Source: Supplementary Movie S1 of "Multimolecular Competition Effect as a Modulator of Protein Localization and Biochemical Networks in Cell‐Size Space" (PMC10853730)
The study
The authors enclose purified proteins in cell-sized water-in-oil microdroplets covered with a lipid monolayer, and ask how the small space and other proteins present in it affect where proteins localize and how biochemical systems behave. One test system is the E. coli Min system, the proteins MinD and MinE, which takes part in choosing the cell division plane.

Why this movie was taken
It is the basic example of the reconstituted Min system in these droplets, with bovine serum albumin (BSA) added at 100 mg/mL. There are no living cells. Each droplet contains 1 µM msfGFP-MinD (green) and 1 µM MinE-mCherry (red); the paper's standard Min mixture also contains 2.5 mM ATP. The droplet interface is E. coli polar lipids and is not itself labelled. Single panel with both colours merged, showing several droplets; by the methods, a fluorescence microscope was used. The printed clock runs from 00:00 to 05:00 (min:s), with frames 10 s apart. Scale bar 20 µm.

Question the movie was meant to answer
Where are MinD and MinE within the droplets, and does their distribution change over time, and if so how?

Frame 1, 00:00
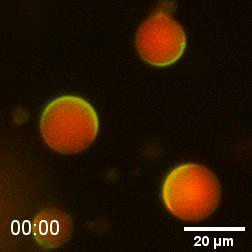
Each droplet is a minimal, cell-free Min system: MinD, MinE and, in the standard mix, ATP, enclosed by an E. coli lipid monolayer and crowded with BSA. From other work, ATP-bound MinD dimerizes and inserts its amphipathic helices into the membrane, recruiting more MinD and then MinE. MinE stimulates MinD's ATPase, which releases MinD to the lumen, where it must exchange ADP for ATP before rebinding. In E. coli this cycle drives pole-to-pole oscillation that keeps division at midcell. In these spheres, 17 to 19 µm across for the three sharpest, there are no built-in poles, so the test is whether the proteins stay uniform, settle into a fixed pattern, or keep moving.

The symmetry is already broken at the start. MinD is concentrated in a crescent along one part of each membrane, leaving the rest of the rim depleted, while much of the MinE signal fills the lumen. The crescents face different ways in different droplets, which argues against a shared cause such as gravity or uneven illumination and suggests each droplet organizes itself. MinE probably also sits in the crescents, since their signal looks mixed, but the merge makes its share hard to judge. One frame cannot distinguish a travelling wave from an oscillation or a static cap.

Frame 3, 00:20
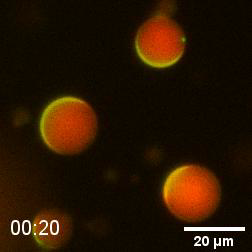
MinD is now travelling along the membrane, so the cap is not static in at least two droplets. The crescent loses MinD at one end while gaining it at the other, moving by about an eighth of the circumference in the uppermost droplet and a fifth in the middle one in 20 s, or about 0.3 and 0.6 µm/s. The two crescents run in opposite senses, and a bright spot on the uppermost droplet's rim, perhaps a protein or lipid clump, does not travel with its crescent. Both argue against shared flow or droplet rotation.

The motion is probably a reaction-diffusion wave: MinE strips MinD from the rear, and ATP-bound MinD from the lumen attaches cooperatively ahead. In the middle droplet the receding end is relatively richer in MinE, most clearly at 00:10, which fits the MinE enrichment at the tail reported for travelling waves in similar droplets (PMC6667215).

The lower-right droplet's crescent shrinks by about a quarter of its length, more from one end than the other, without gaining MinD ahead, so its cycle may be slower or moving partly out of the focal plane. It is too early to tell whether the moving crescents will circle or reverse.

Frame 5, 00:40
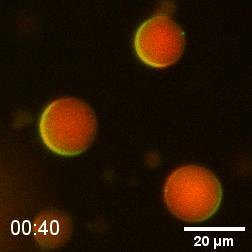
The Min proteins now appear to run in two modes. In the lower-right droplet MinD jumps sides: its old cap shrinks from both ends and looks relatively richer in MinE by 00:30, then is almost gone at 00:40 as a faint new MinD cap appears opposite. This resembles pole-to-pole oscillation, probably because MinE clears the old cap and released MinD, recharged with ATP, rebinds where membrane MinE is lowest. A wave crossing the sphere outside the focal plane could look similar, and a diffuse MinD signal remains in the middle of the droplet while the rim is nearly bare.

In the other two sharp droplets MinD keeps circling in the same opposite senses, by about another sixth of a turn. Their leading ends look MinD-rich and their rears relatively richer in MinE, so the polarity seen earlier in the middle droplet now holds in both and supports MinE-driven release behind the wave. The bright spot on the uppermost rim drifts slightly against its wave, again arguing against droplet rotation.

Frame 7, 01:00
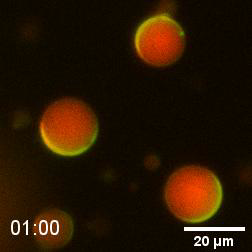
In the lower-right droplet MinD is rebuilding a full cap on the side opposite the one it left. The cap brightens steadily and spreads at both ends rather than sliding one way, which favours a side-to-side oscillation over a circling wave, although a wave tilted out of the focal plane is still possible. As the cap grows, the lumen loses MinD signal and looks relatively richer in MinE. That fits MinD released from the old cap, probably recharged with ATP, binding cooperatively to the new one before MinE catches up.

In the other two droplets the circling continues without reversal, by about a sixth of a turn or slightly more, giving a period of roughly 2 min if the pace holds. MinD's advancing front has reached the bright spot on the uppermost droplet, while the spot stays nearly in place, so the wave is rebinding ahead rather than carrying the membrane along. The blurred lower-left droplet now also gains a faint MinD-rich rim on one side.

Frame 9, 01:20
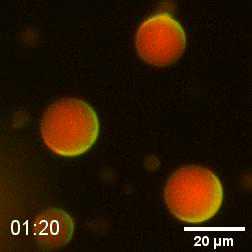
In the lower-right droplet, MinE is now catching up with the new MinD cap. The cap stays on the same side and hardly extends, but its signal shifts from MinD-rich to more evenly mixed. The old cap showed a similar rise in relative MinE before it vanished, so this is probably the lag between MinD binding and MinE recruitment that sets up release. Net loss of MinD from this cap has not clearly begun.

In the middle droplet, MinE's place at the rear is clearest yet: a MinE-rich tip marks the retreating end at 01:10 and is fading by 01:20, while nearly pure MinD signal climbs the opposite flank. This supports MinE-driven detachment behind a front of fresh MinD binding. The uppermost droplet's wave continues in the opposite sense, at a similar pace, and its bright spot no longer stands out within the arriving MinD. The blurred lower-left droplet's MinD rim brightens and spreads, so it too appears active.

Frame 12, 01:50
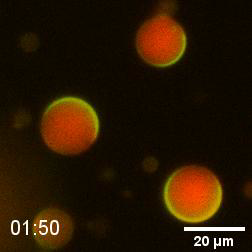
In the lower-right droplet MinD now spreads from one end of its cap, which makes my reading of side-to-side oscillation less secure. From about 01:40 MinD-rich signal runs along the rim toward the side the first cap occupied, while the opposite end, already mixed with MinE, begins to dim and retreat. That is the polarity of a travelling wave, so the earlier jump was either an oscillation now turning into rotation or a wave crossing the sphere outside the focal plane.

In the middle droplet the wave advances about a quarter turn in 30 s, supporting the 2 min period. Its retreating end stays MinE-rich as it moves, so MinE-driven release probably keeps pace with MinD binding at the front. The uppermost wave covers just over a quarter of a turn in the opposite sense, leaving a small spot behind that resists clearance, probably a clump. In the blurred lower-left droplet MinD leaves one flank, passes across the top at 01:40 and reaches the opposite flank by 01:50, so it too carries a moving pattern rather than simply releasing MinD.

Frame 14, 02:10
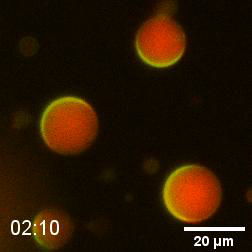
In the lower-right droplet the Min system is now circling too. MinD binds ahead along the rim that first held the old cap and onto the adjoining membrane, while the MinE-mixed opposite end loses MinD, mostly by 02:00. The broad crescent shrinks to about half the rim and its centre moves roughly a quarter turn in 20 s, with a MinD-rich front and a rear richer in MinE. Either an early oscillation gave way to rotation, as reported in similar droplets, where pole-to-pole oscillation settles into travelling waves (PMC6667215), or the wave's path was tilted out of focus.

The uppermost wave runs in the same sense and the middle one in the opposite sense, each about a fifth of a turn or slightly less, so the sense is probably set by chance symmetry breaking in each droplet. In the blurred lower-left droplet MinD is now concentrated on the flank it occupied at the start, suggesting that its pattern has completed about one cycle.

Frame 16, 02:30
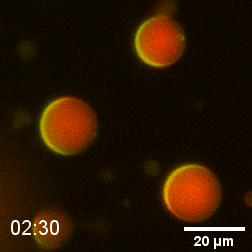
MinD and MinE keep circling without reversal in the uppermost and middle droplets. Their crescents each advance by about a sixth of a turn in opposite senses, in line with a period near 2 min. They now face the same way, but only because they are passing each other, so this is not synchrony. MinD-rich signal leads on the membrane ahead, while the trailing ends look richer in MinE before they clear.

In the lower-right droplet MinD leaves the trailing rim over about an eighth of a turn, while the front hardly advances. Its crescent becomes shorter, thinner and more mixed with MinE. Release probably outpaces binding on the visible membrane for the moment, though a wave tilting out of focus would also dim the rim.

On the uppermost droplet's cleared side, a small ring-like spot stays behind, perhaps a vesicle rather than the clump I suggested. The blurred lower-left droplet's MinD rim weakens, consistent with another release phase or with its wave leaving the focal plane.

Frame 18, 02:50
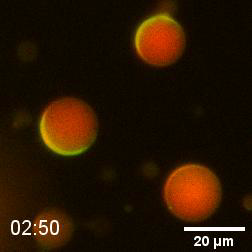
In the lower-right droplet the visible membrane is now nearly emptied of MinD. The crescent fades almost in place to a thin rim mixed with MinE, without a strong new front beside it, while the interior gains some MinD signal. MinE-driven release probably contributes, since freed MinD must recharge with ATP before rebinding. But the interior gain is small, and total MinD signal in this view falls by about a tenth, so part of the wave has probably moved onto membrane above or below the focal plane. The first cap was lost in a similar way near 00:40, about 2 min 10 s ago, so this may be one recurring cycle, whether a side-to-side alternation or a tilted circling wave.

The other two waves keep circling in opposite senses, by roughly a sixth to a fifth of a turn. In the middle droplet the polarity is sharp, with a compact MinD-rich front and a rear richer in MinE that clears behind it. The blurred lower-left droplet's MinD rim remains weak.

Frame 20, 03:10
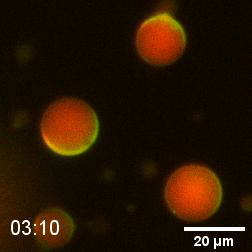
In the lower-right droplet MinD is returning to the membrane on a new side. At 03:00 the old crescent has almost gone and only faint signal marks the rim, but by 03:10 a thin MinD-rich arc runs along the flank roughly opposite the site just cleared. Meanwhile the diffuse MinD signal inside is not even: its brighter part swings from the top toward the new arc, in the sense this droplet circled earlier. That suggests membrane-bound MinD crossing outside the focal plane, together with freed MinD that recharges with ATP and binds where little MinE remains. This repeats the switch at 00:40, about 2.5 min later, and now leans toward an out-of-plane wave over strict side-switching. A small MinD spot on the cleared rim drifts slightly the other way, so the droplet itself is not turning with the wave.

In the middle droplet the wave covers about a sixth of a turn, with almost pure MinD climbing the front flank and a MinE-rich tip at the retreating end. The uppermost wave moves about a fifth of a turn the opposite way. Its rim bulges with mixed Min signal beside a blurred neighbour, perhaps an attached droplet or lipid. The blurred lower-left droplet regains a MinD rim on its far flank, indicating another binding phase there.

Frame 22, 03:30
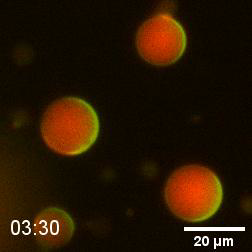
In the lower-right droplet MinD is now assembling a full cap on the membrane where only a thin arc had formed. The arc thickens by 03:20, then spreads mainly at one end, in the sense this droplet circled earlier, while the interior loses MinD signal and looks relatively richer in MinE. Cooperative binding of recharged MinD is therefore probably outrunning MinE-driven release again on this membrane. A cap formed on the same flank after 00:40, so the cycle recurs about every 2 min 20 s to 2.5 min. The first cap spread at both ends, however, whereas this one grows one way, so the motion looks more like rotation than before: a wave tilted out of focus, or an oscillation turning into rotation.

The middle wave advances about a sixth of a turn, with MinD binding ahead and a MinE-rich tip retreating behind. The uppermost wave moves similarly in the opposite sense. As its rear passes the bulge, MinD is lost there and the remaining signal becomes richer in MinE, so that membrane probably takes part in the cycle. The blurred lower-left droplet keeps its MinD rim.

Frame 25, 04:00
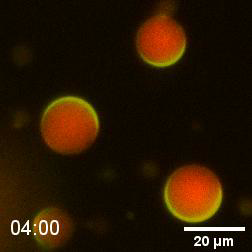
In the lower-right droplet the Min cap has turned into a circling wave again. MinD binds steadily along the rim ahead of the cap, reaching the far flank by 04:00, while the opposite end, now more mixed with MinE, begins to thin. The cap's centre moves nearly a fifth of a turn in 30 s. The same sequence, a cap forming on one flank and then spreading one way, began near 01:40, so it repeats. That favours a single wave on a tilted path over an oscillation that gave way to rotation once, though a gradual change is still possible and only optical sections could prove either.

The middle and uppermost waves each advance about a quarter turn in opposite senses, still near a 2 min period. In the middle droplet the MinE-rich tip is cleared early, and the remaining crescent then looks more evenly mixed, probably because MinE is joining the newly bound MinD. In the blurred lower-left droplet MinD leaves one flank, passes across the top at about 03:40 and is concentrated on the opposite flank by 04:00, the same route it took near 01:40.

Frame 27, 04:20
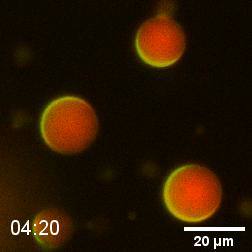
The lower-right droplet is repeating its rotation phase. MinD binds in a thin, MinD-rich arc up the flank ahead, reaching the far top of the rim by 04:20, while the rear is stripped quickly: the flank behind loses most of its crescent by 04:10 and is clear by 04:20. The crescent shifts by about a fifth of a turn and now covers about half the rim, much as it did at 02:10. The same state returning after roughly 2 min 10 s supports one recurring wave, and suggests ATP is not yet limiting.

The uppermost wave advances by about an eighth of a turn in the same sense, and the middle one by about a fifth in the opposite sense. In the middle droplet the crescent keeps its length but dims slightly, so somewhat less MinD sits on each stretch of membrane, or the wave is tilting out of focus. It dimmed similarly at this position near 02:10, so this probably belongs to the cycle rather than to a loss of activity. In the blurred lower-left droplet MinD shifts along one side of the rim, suggesting that it also carries a travelling wave.

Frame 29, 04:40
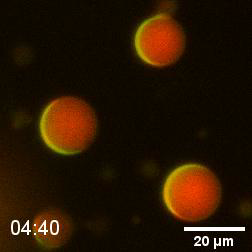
In the lower-right droplet the Min wave is entering its release-dominated phase again. MinD leaves the trailing membrane first, clearing the bottom of the rim by 04:40, and the rear of the crescent turns richer in MinE. The front moves only slightly past the top, and the whole crescent becomes more mixed with MinE, probably because MinE is catching up with slowing MinD binding. The droplet did much the same at 02:30, about 2 min 10 s ago, which again fits one repeating wave.

In the middle droplet the wave advances by about a sixth of a turn, with fresh MinD leading. Its crescent becomes compact and slightly brighter again, so the dimming at 04:20 was temporary. The uppermost wave moves about a sixth of a turn in the opposite sense, and MinD rebinds up to the bulge. All three crescents now roughly face the same way, but the middle one runs in the opposite sense, so this is a passing alignment. The blurred lower-left droplet loses MinD from its rim.

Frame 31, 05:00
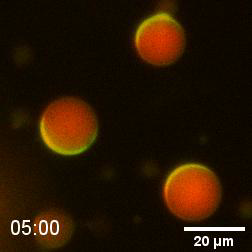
At the end of the movie MinD and MinE are still travelling, so ATP has probably not run out. In the middle droplet, fresh MinD binds along the flank ahead with little MinE signal, while a MinE-richer rear retreats, and the crescent advances by roughly a sixth of a turn. The uppermost wave moves similarly in the opposite sense. MinD leaves its lower rim and refills the bulge, which carried a comparable signal near 03:10, so that membrane takes part repeatedly, at an interval close to the 2 min period.

In the lower-right droplet MinD is again lost faster from the rear than it is gained ahead. This time the crescent keeps a clear MinD signal over about a third of the rim and its front still creeps past the top, whereas at the same stage of the cycle near 02:40 it was short and fading almost in place. The motion along the visible rim has therefore become more like plain rotation with each cycle, either because the wave's path is turning into the focal plane or because an early oscillation is settling into rotation. The blurred lower-left droplet has almost no MinD rim left.

Over five minutes, then, the Min proteins neither became uniform nor settled into a fixed cap. MinD repeatedly exchanges between membrane and lumen, with relative MinE enrichment behind, although the lower-right wave's path in three dimensions remains unresolved.

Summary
These droplets run a cell-free Min cycle. From other work, ATP-bound MinD binds the lipid monolayer cooperatively and recruits MinE. MinE triggers ATP hydrolysis and release, and freed MinD must regain ATP before rebinding. Patterns were already asymmetric at 00:00, with MinD in a crescent on each sharp droplet and much MinE in the lumen. By 00:20 the crescents in the uppermost and middle droplets were travelling. They circled in opposite senses without reversing and returned to nearly their starting positions at 04:00, two turns at about 2 min each, as reported earlier for tagged Min proteins in droplets (PMC9177070). MinD-rich fronts led and MinE-richer rears retreated, which fits binding ahead and MinE-driven release behind; MinE at the tail is known from similar droplets (PMC6667215).

The lower-right droplet repeated a longer sequence, about 2 min 20 s. Its cap faded and reappeared roughly opposite (00:40, 03:10), then spread one way (from about 01:40 and by 04:00). Its diffuse inner MinD signal swung in the circling sense while the rim was bare, so this is probably one wave on a tilted path. Because each cycle looked more like plain rotation, an early oscillation settling into rotation, as described in such droplets (PMC6667215), is also possible. In the blurred lower-left droplet MinD moved from flank to flank and back about every 2 min. Cycling continued at 05:00.

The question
MinD forms a crescent on part of the membrane and is also present in the lumen. MinE shares the crescent, especially its rear, but much of its signal is in the lumen. The distribution changes continually: crescents circle the rim in two sharp droplets, while the third shows circling mixed with apparent side-switching. The movie answers clearly that localization is dynamic and periodic, as 00:00, 01:20, 02:30, 04:00 and 05:00 show. It answers only partly for MinE's exact share, because the channels are merged, and for the waves' paths in three dimensions. Without a droplet lacking BSA, ATP or MinE, it cannot show which of these the waves require; in similar droplets, waves needed ATP and, with E. coli lipids, appeared on adding concentrated BSA, which keeps MinE off the membrane when MinD is absent (PMC6667215).

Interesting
1. Direction differs between droplets and persists once visible. Two sharp droplets circle in one sense and the middle one in the other, so direction is probably set by chance symmetry breaking. I am confident of the difference but not its cause. Filming many droplets from encapsulation, or bleaching the membrane and letting the wave restart, would test it.

2. The period barely follows size. The uppermost droplet (about 17 µm) and the middle one (about 19 µm) both take about 2 min, so their waves travel at roughly 0.45 and 0.5 µm/s, while the similar-sized lower-right droplet takes about 2 min 20 s. Reaction rates or protein content may set the period more than circumference. This is tentative with so few droplets; measuring period against diameter and MinE:MinD ratio would test it.

3. In the lower-right droplet, inner MinD signal does not simply mirror the cap. It rises as the cap fades (02:50) and falls as a new cap starts (01:00, 03:30), as exchange with the lumen would predict. But it rises again while the cap is still growing (01:40, 04:00), and total MinD signal in view drops by about a third from 01:50 to 03:00. Much of this change is therefore probably membrane-bound MinD moving out of focus, and I am unsure how much lumenal exchange adds. Separate-channel optical sections would tell the two apart.

